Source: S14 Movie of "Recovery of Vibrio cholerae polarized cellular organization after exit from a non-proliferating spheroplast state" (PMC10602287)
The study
The authors turn the rod-shaped bacterium Vibrio cholerae into non-proliferating spheroplasts with L-arabinose, remove the sugar, and film single cells to study how shape and internal organization are re-established. They use drugs and a mutant to test the roles of the different cell-wall synthesis machineries.

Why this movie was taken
It shows the effect of one drug on ordinary cells, for comparison with spheroplasts given the same drug. Exponentially growing rod-shaped cells (N16961 derivative, strain EPV50), not treated with L-arabinose, are filmed in M9 minimal medium with 10 µg/ml A22 at 30°C. A22 inhibits MreB, the actin-like protein of the peptidoglycan-synthesizing Rod-complex. Single panel, greyscale bright-field, with no fluorescent marker shown; by the general methods, each image is reconstructed from a stack of 32 focal positions, and cells with drug are on agarose pads. One frame every 5 min; 255 frames, so about 21 h if none are missing. No clock or scale bar is visible in the first and last frames.

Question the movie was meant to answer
What happens, if anything, to the shape, size and growth of proliferating V. cholerae cells over time when MreB is inhibited with A22?

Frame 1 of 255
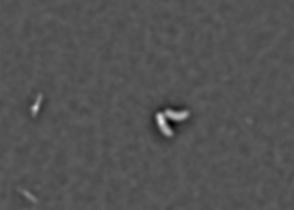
Vibrio cholerae keeps its curved-rod form through its peptidoglycan wall, a cross-linked mesh that holds the cell's shape against turgor. In rod-shaped bacteria generally, MreB filaments under the inner membrane orient the Rod complex, in which RodA and PBP2 insert new wall around the cylinder, so the cell lengthens at constant width. The FtsZ-organized divisome builds the new poles at midcell, and class A penicillin-binding proteins add and repair wall more diffusely. In V. cholerae the periplasmic filament CrvA biases growth between the two flanks, giving the comma shape.

A22 blocks MreB's function, so the experiment asks what happens when oriented side-wall synthesis fails while metabolism and the other synthases may continue. Cells could stop growing, widen and round up, or lyse, and division could fail if the divisome cannot span a wider cell.

At this point the two central cells still have their inherited architecture: both are slender, of even width, gently curved and round-ended, with no bulge or obvious constriction. Their similar lengths and nearly touching poles suggest that they are sisters, though how far each is through its cycle cannot be told from one image. Existing wall holds its shape without MreB, so a normal outline does not tell us whether the drug has already acted. Whether the fainter, thinner objects nearby are living cells is unclear.

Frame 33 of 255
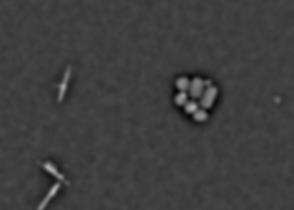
A22-treated cells keep growing and dividing for at least 160 min, but most no longer hold rod width. One founder had divided by 15 min and the other by about 35 min; the view shifts abruptly at the first division, but cell growth looks continuous across it. Their four daughters were short, nearly straight ovals, and three of them widened, so the comma shape was lost within about one generation. This is what would be expected if oriented Rod-complex insertion fails while less directed synthesis, probably by class A PBPs, enlarges the wall.

The divisome still works. By about 125–135 min two daughters were constricting, and by 160 min each had split into two nearly round cells, so division itself probably builds much of their new surface. The other two remain undivided: one has lengthened as a thick, straight rod, and the broad one developed a side lobe that now looks like a separate small body, possibly a minicell from misplaced division. No lysis is evident. The thin objects are probably not bacteria: one lengthens by about half while staying straight and equally thin, and none divides, which suggests needle-shaped crystals growing in the pad, of unknown composition.

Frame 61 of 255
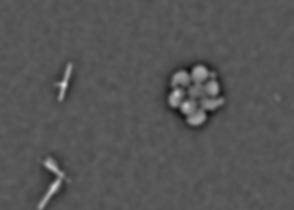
The A22-treated cells keep enlarging, but division is falling behind growth. The thick rod pinched and split by about 205 min, and the broad cell followed by about 255 min, giving eight cells plus the small body. The four round cells born by 160 min have swollen for another 140 min without a clear division, although their mothers divided about 100–125 min after birth, so the delay is real but still modest. Undirected wall synthesis probably continues, while FtsZ rings must close across ever wider cells; in near-spheres, Min oscillation also lacks a stable long axis to mark midcell.

Shape errors are now varied. One daughter of the rod extended a narrow side protrusion between about 255 and 300 min, and others became kidney-shaped or lopsided, suggesting locally uneven wall growth or off-centre, incomplete constriction. The central daughter is dim and irregular, perhaps squeezed or out of focus, or losing contents; lysis is not established. The small body has barely grown, consistent with a minicell.

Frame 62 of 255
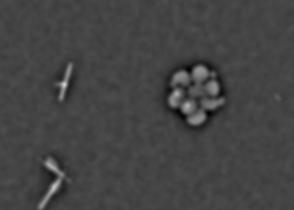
The A22-treated cells did not visibly change over these 5 min: all eight cells and the small body are still present, and none divides, lyses or clearly alters its outline. That fits the pace of growth here. If the cells still added mass at about the earlier rate, with roughly 100–125 min between divisions, each would gain only a few percent in volume, and a near-sphere would widen by about 1%, too little to see.

The narrow side protrusion and the kidney-shaped outlines persist, so these deformities are probably held by the wall rather than being passing fluctuations. The indentations have not deepened measurably, so whether they are slow division sites or uneven growth stays open. The central daughter remains dim without shrinking or vanishing, which argues against abrupt lysis in this interval; the whole field darkened together, so the cells' lower brightness does not indicate lost contents.

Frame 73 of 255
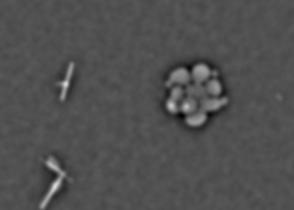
The A22-treated cells are still growing, but none clearly completes a division in this hour. The lopsided cell on the cluster's flank comes to show a dim inner end and a bright outer end from about 325 min, and these spread apart by 360 min. The two ends stay joined and no cleft opens between them, so this is more likely one lengthening cell that is tipping over beside its neighbour than two daughters separating. A slow or incomplete septum cannot be excluded in bright field, but nothing here shows that the divisome has acted in this cell.

The neighbouring broad cell has extended a small nub on its outer side from about 330 min, and the older side protrusion persists and has lengthened slightly. Such local outgrowths fit wall insertion concentrated in patches, or an off-centre division that cuts off a small piece. The other round cells enlarge only slightly without splitting, the small body remains small, and the central cell stays dim. No cell bursts, so wall synthesis and repair still withstand turgor.

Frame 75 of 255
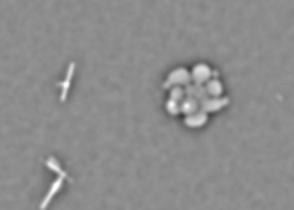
The A22-treated cells are mostly unchanged over these 10 min, but the broad cell is still pushing out its nub, which now reaches slightly farther from the cluster. Growth spread over the whole surface would barely move an outline in this time, so this advance suggests that wall synthesis or wall yielding is concentrated at that site. It could be a local outgrowth, or a small pole being set apart by an off-centre septum; the neck cannot be compared reliably because the background brightened almost twofold between the two images.

The older side protrusion keeps its narrow form and lengthens little, if at all. The lopsided flank cell still has a bright outer end and a dimmer inner end, joined and no farther apart, so no division is shown there. The other cells neither split nor burst, and the small body stays small.

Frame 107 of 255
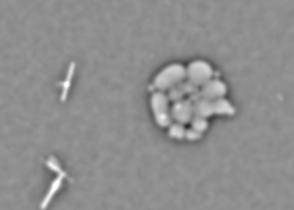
Division continues in the A22-treated cells, but the sites are irregular and the products unequal. The kidney-shaped cell on the edge pinched by about 395 min and had separated by about 410–425 min. One daughter then lengthened, bent and formed two lobes by 530 min, so its notch was probably a slow division site. The broad cell's nub became set off by a neck and rounded into a small bead by about 425 min, and has barely grown since, like a minicell cut off by a misplaced septum, perhaps because Min positioning is disturbed. The lopsided flank cell lies against the cluster as one elongated, continuous cell without a visible septum.

The largest cells keep swelling without splitting, which suggests diffuse wall synthesis still outpaces septation there. The older protrusion held its narrow taper until about 450 min, then broadened into a wedge. Small, dim bodies now crowd the centre; division, overlap or damaged cells could explain them, but no burst is evident.

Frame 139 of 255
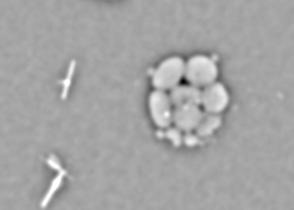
The wall of one A22-treated cell fails: the wedge-shaped cell balloons and is gone within about 10 min, the first strong evidence of lysis here. The wedge kept its angular form until 660 min, rounded into a smooth, wide bulge by 665 min, and had disappeared by 670 min, leaving only faint specks beside the cluster. Its neighbours on both sides are still present and close into the space, so the lost cell is the one that bulged. Most likely its wall yielded locally, turgor inflated it, and it burst; the rupture itself falls between two images. The neighbour above also changed from angular to rounded as the wedge disappeared, as expected if the two had been pressing on each other.

The large cells continue to swell without dividing, so growth and septation remain uncoupled. In contrast, a small cell at the cluster edge became lobed and pinched off a tiny bead by about 600 min, suggesting that division still operates in narrow bodies but is badly placed. The older beads barely grow, as expected for minicells.

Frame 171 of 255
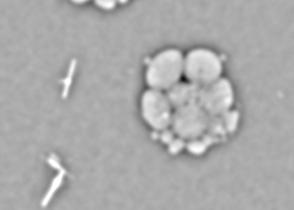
The A22-treated cells still separate growth from division by size: the narrow ones divide, while the large ones mainly swell. The elongated cell on the flank that lost a neighbour pinched and split by about 700 min, soon after the space beside it opened. Its outer daughter then became angular and lengthened into a wedge, whereas the inner one stayed dim and irregular. The lobed cell at the cluster edge resolved into two bodies by about 820 min. FtsZ rings probably still close across these narrow cells, but their daughters cannot build a regular cylinder without MreB.

The cluster as a whole covers only about a fifth to a quarter more area than 160 min ago, and its large outer cells and central round cell swell without clear division. If they grew about equally in all directions, that is well short of a volume doubling, so growth has probably slowed; drug stress or nutrient limits could explain it. The upper central cell became lobed and mottled, but crowding prevents distinguishing division, overlap and damage. The older beads remain small, and no further cell loss is evident.

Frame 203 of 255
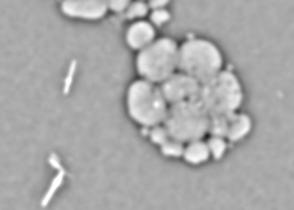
A large A22-treated cell suddenly pushes part of itself out as a round body, the main event of this interval. At 1000 min its outline is whole and only a small bead lies between it and the encroaching neighbouring microcolony; at 1005 min a smooth round body sits at that spot, and by 1010 min it has more than doubled in area. Over the same 10 min the large cell loses about a quarter of its own area, while the neighbouring large cells do not shrink. If both bodies are roughly spherical, their summed volume is not larger than before, so cell contents have probably been forced by turgor through a weak place in the wall. This is too fast for growth or ordinary division, and the colony's nearby cells remain in place, which argues against one of them having moved in.

Otherwise the cells keep adding mass: the cluster covers roughly half again as much area as 160 min ago, so slowed growth has not become arrest. The large outer cells swell without regaining rod form, consistent with dispersed, MreB-independent wall synthesis. The wedge on the flank lost its angles, lengthened and rounded without vanishing, so rounding alone does not predict lysis. The upper central cell now has a clear oval outline, so its earlier mottling probably owed much to overlap. The beads stay small, and some slide along the surfaces of the large cells, as detached bodies would.

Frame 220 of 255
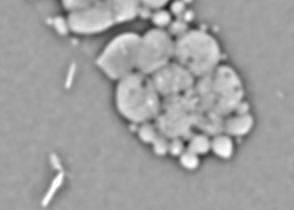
The body extruded from the large cell keeps inflating, at first partly at that cell's expense. Between 1010 and 1035 min it gains nearly half its area while the parent loses another tenth, so contents probably still pass between them, although a straight dim line now separates them. The parent then barely shrinks, yet the body goes on to more than double its starting area by 1095 min, with a pointed corner by about 1035 min and a broad, beaked wedge at the end. If it grew equally in every direction its volume would more than triple, too much for biosynthesis at the earlier pace. Its middle also becomes dimmer than its rim, which suggests that it is thinning or taking up water as it spreads; a weakly walled envelope flattening against its surroundings would do this, but bright field cannot show how much wall it has.

Narrow bodies still divide: at the outer edge, one oval cell separates into two by about 1065 min and an elongated one by about 1080 min, so the divisome probably remains active.

Discrete dark spots become clearer in several large cells. In MreB- or RodA-deficient *E. coli*, surplus inner membrane folds inward into fluid-filled vesicles, and something similar may occur here, though gaps between overlapping cells could mimic it. No lysis is evident.

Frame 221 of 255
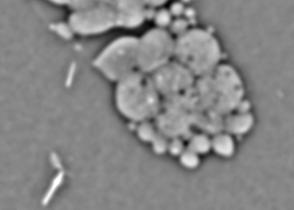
The neighbouring colony advances, and the beaked wedge facing it changes shape too quickly for growth to be the main cause. In 5 min the wedge's side facing the colony draws back and flattens, while its beak reaches slightly farther out. This suggests that crowding is squeezing or turning a large, deformable cell, although a visible gap leaves direct pushing unproven. Its projected area does not clearly increase, which strengthens the earlier idea that reorientation or flattening, not only biosynthesis, contributed to its rapid enlargement. The small elongated cell at the colony's edge also swings round, and a nearby bead shifts, so bodies here are still moving passively.

Elsewhere, no cell clearly divides or lyses. The dark spots within the large outer cells keep their positions, so they are not momentary image noise; this fits persistent membrane-bound vesicles, but overlap or other internal structures remain possible.

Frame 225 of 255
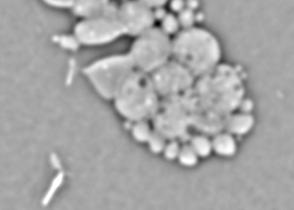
The crowded A22-treated cells slip past one another in a short burst rather than growing steadily. The wedge does most of its turning and displacement by about 1110 min: its side facing the neighbouring colony retreats and its far flank swings outward, then its outline barely changes for 10 min. A shift that starts and stops in this way suggests that crowding stress was released as large, deformable cells changed contacts. Meanwhile, the wedge keeps its sharp corner, so its wall probably holds that local shape while the body moves.

The small beads shift places too, and two come to lie beside the mottled outer cell, as expected for detached minicells, though wall blebs or debris are possible. That cell's smooth edge becomes ragged, which could be bead overlap or early damage; it has not collapsed.

The round cell beside the wedge keeps a dark spot that becomes rounder and clearer while staying inside its outline. This favours an internal vesicle over a gap between cells, without proving it. No division or lysis is clear.

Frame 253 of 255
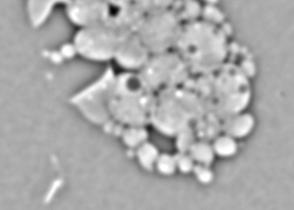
The A22-treated cells appear to keep expanding internal compartments. In the round cell beside the wedge, the dark spot enlarges to about 1.5 times its former diameter by 1210 min and about 1.6 times by now, staying smooth and inside the cell, which strengthens the vesicle reading. In another movie of this study, an isolated mecillinam-treated giant cell develops similar dark discs with no neighbours to form gaps. As in MreB-deficient *E. coli*, membrane synthesis probably outpaces surface growth and the excess folds inward. A second dark patch, between the central round cell and its dim neighbours, rounded up by about 1200 min, then shrank sharply by 1210 min. The outer small cells shifted outward and a gap opened beside it at 1215 min, so that patch could have been a vesicle that emptied, or a space between cells that closed.

A small lobe emerges from the wedge's rear flank by about 1155 min and becomes two beads by about 1235 min. Misplaced division or blebbing could explain this, though a hidden body could have slipped out. Crowding still reshapes the cluster: a round cell pushes in beside the wedge by about 1190 min, and the central cell later bulges smoothly into the new gap. The mottled outer cell's edge is smoother, so its raggedness was probably bead overlap. No cell clearly lyses, while the needles shorten from their ends and fade, as expected for dissolving crystals.

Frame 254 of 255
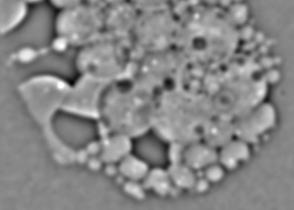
The A22-treated cells have changed too much and too widely for one 5-min step, so images are probably missing and the order and speed of events cannot be recovered. The needle crystals offer a rough clock: the longest remaining one had lost only about a sixth of its length in the previous 85 min, yet it is no longer seen, so the gap may be hours unless it was displaced. Over that unknown interval the colony kept gaining mass: the large cells are broader, the small cells along the outer edge are larger, and small bodies are more numerous there. Growth, and probably division or budding of narrow cells, thus seems to have continued without any return to rod form.

The wedge, or the bodies that replaced it, now forms angular, concave sheets with an arm reaching the beads around an open gap. A freely inflated cell would round up, so a weakly supported envelope has probably been stretched or pinned between neighbours; low turgor or several overlapping cells could also explain this.

Dark compartments are larger or newly clear in several big cells, extending the vesicle reading, whereas the round cell's compartment now looks flattened or partly covered. No lysis can be established across this gap.

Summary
V. cholerae* holds its curved-rod shape with a turgor-stressed wall, whose sidewall synthesis is normally guided by MreB. With A22 present, the two founder rods kept growing and divided by about 15 and 35 min, but their daughters became ovals, and the next generation near-spheres by 160 min. By about 255 min there were eight cells and a minicell-like body. Growth then outran division. Large cells swelled with few clear divisions, while narrow or irregular cells pinched at about 410–425, 700 and 1065–1080 min, often unequally, leaving small beads. This suggests that undirected wall synthesis, probably by class A PBPs, and the divisome both stayed active. Two abrupt envelope failures are visible: a wedge-shaped cell ballooned at 665 min and was gone by 670 min, so it almost certainly lysed; and at 1005 min a large cell extruded a round body that inflated while the parent lost about a third of its area by 1035 min. That body flattened into a wedge. From about 1095 min, dark compartments became clearer in large cells, and crowding against a neighbouring colony displaced deformable cells. Before the final frames images are missing, perhaps hours of them. By then the cells were very large, some angular or stretched, and none had regained rod form.

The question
The movie answers the shape and size question clearly for this lineage: with A22, proliferating rods become round, very large and irregular, yet keep adding mass. Frame 1 shows curved rods, frame 33 rounded daughters, frames 73 and 139 swelling cells, and frames 221 and 254 giant cells among small ones. Growth and division are answered only partly. Division continues but becomes uneven; the cluster's area rose only about a quarter between 690 and 850 min, then about half again by 1010 min. Overlap and the late jump prevent reliable rates or counts. In a *V. cholerae* strain with reduced wall endopeptidases but ShyA still expressed, an MreB or PBP2 inhibitor likewise left mass increase near the control rate while viable counts plateaued (PMC8092314). In the study's mecillinam movie, a rod also divides once and then swells into giant round cells, which points to loss of Rod-complex synthesis as the cause. No untreated cells are shown here, and this movie alone cannot prove that MreB is the only target.

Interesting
First, dark spots persist inside large cells, and one widened about 1.6-fold by 1260 min (frames 225–253). They may be inner-membrane vesicles formed when membrane synthesis exceeds surface growth; an isolated mecillinam-treated cell shows similar discs where no neighbour could leave a gap. I am moderately confident, but another dark patch here shrank sharply as cells shifted and may have been a space between cells. Membrane dye with a periplasmic fluorescent protein, or cryo-electron tomography, could test this.

Second, narrow bodies divide while large ones mostly swell, and beads barely grow. FtsZ rings may fail to close across wide cells, and disturbed Min positioning may yield minicells. Confidence is moderate for the size trend and low for the mechanism. FtsZ and MinD fusions, DNA staining, and extra FtsZ would test it.

Third, a body extruded within 5 min from a large cell becomes a pointed wedge, and concave sheets later occupy that place (frames 201–254). Contents may have been forced through a weak place in the wall into a poorly walled envelope that neighbours then stretch and pin. Confidence is moderate for extrusion, because the parent shrinks as the body grows, and low for its wall content and later fate. Osmotic shocks, wall labelling with fluorescent D-amino acids, inner- and outer-membrane markers, and isolated cells in microchambers could distinguish these.

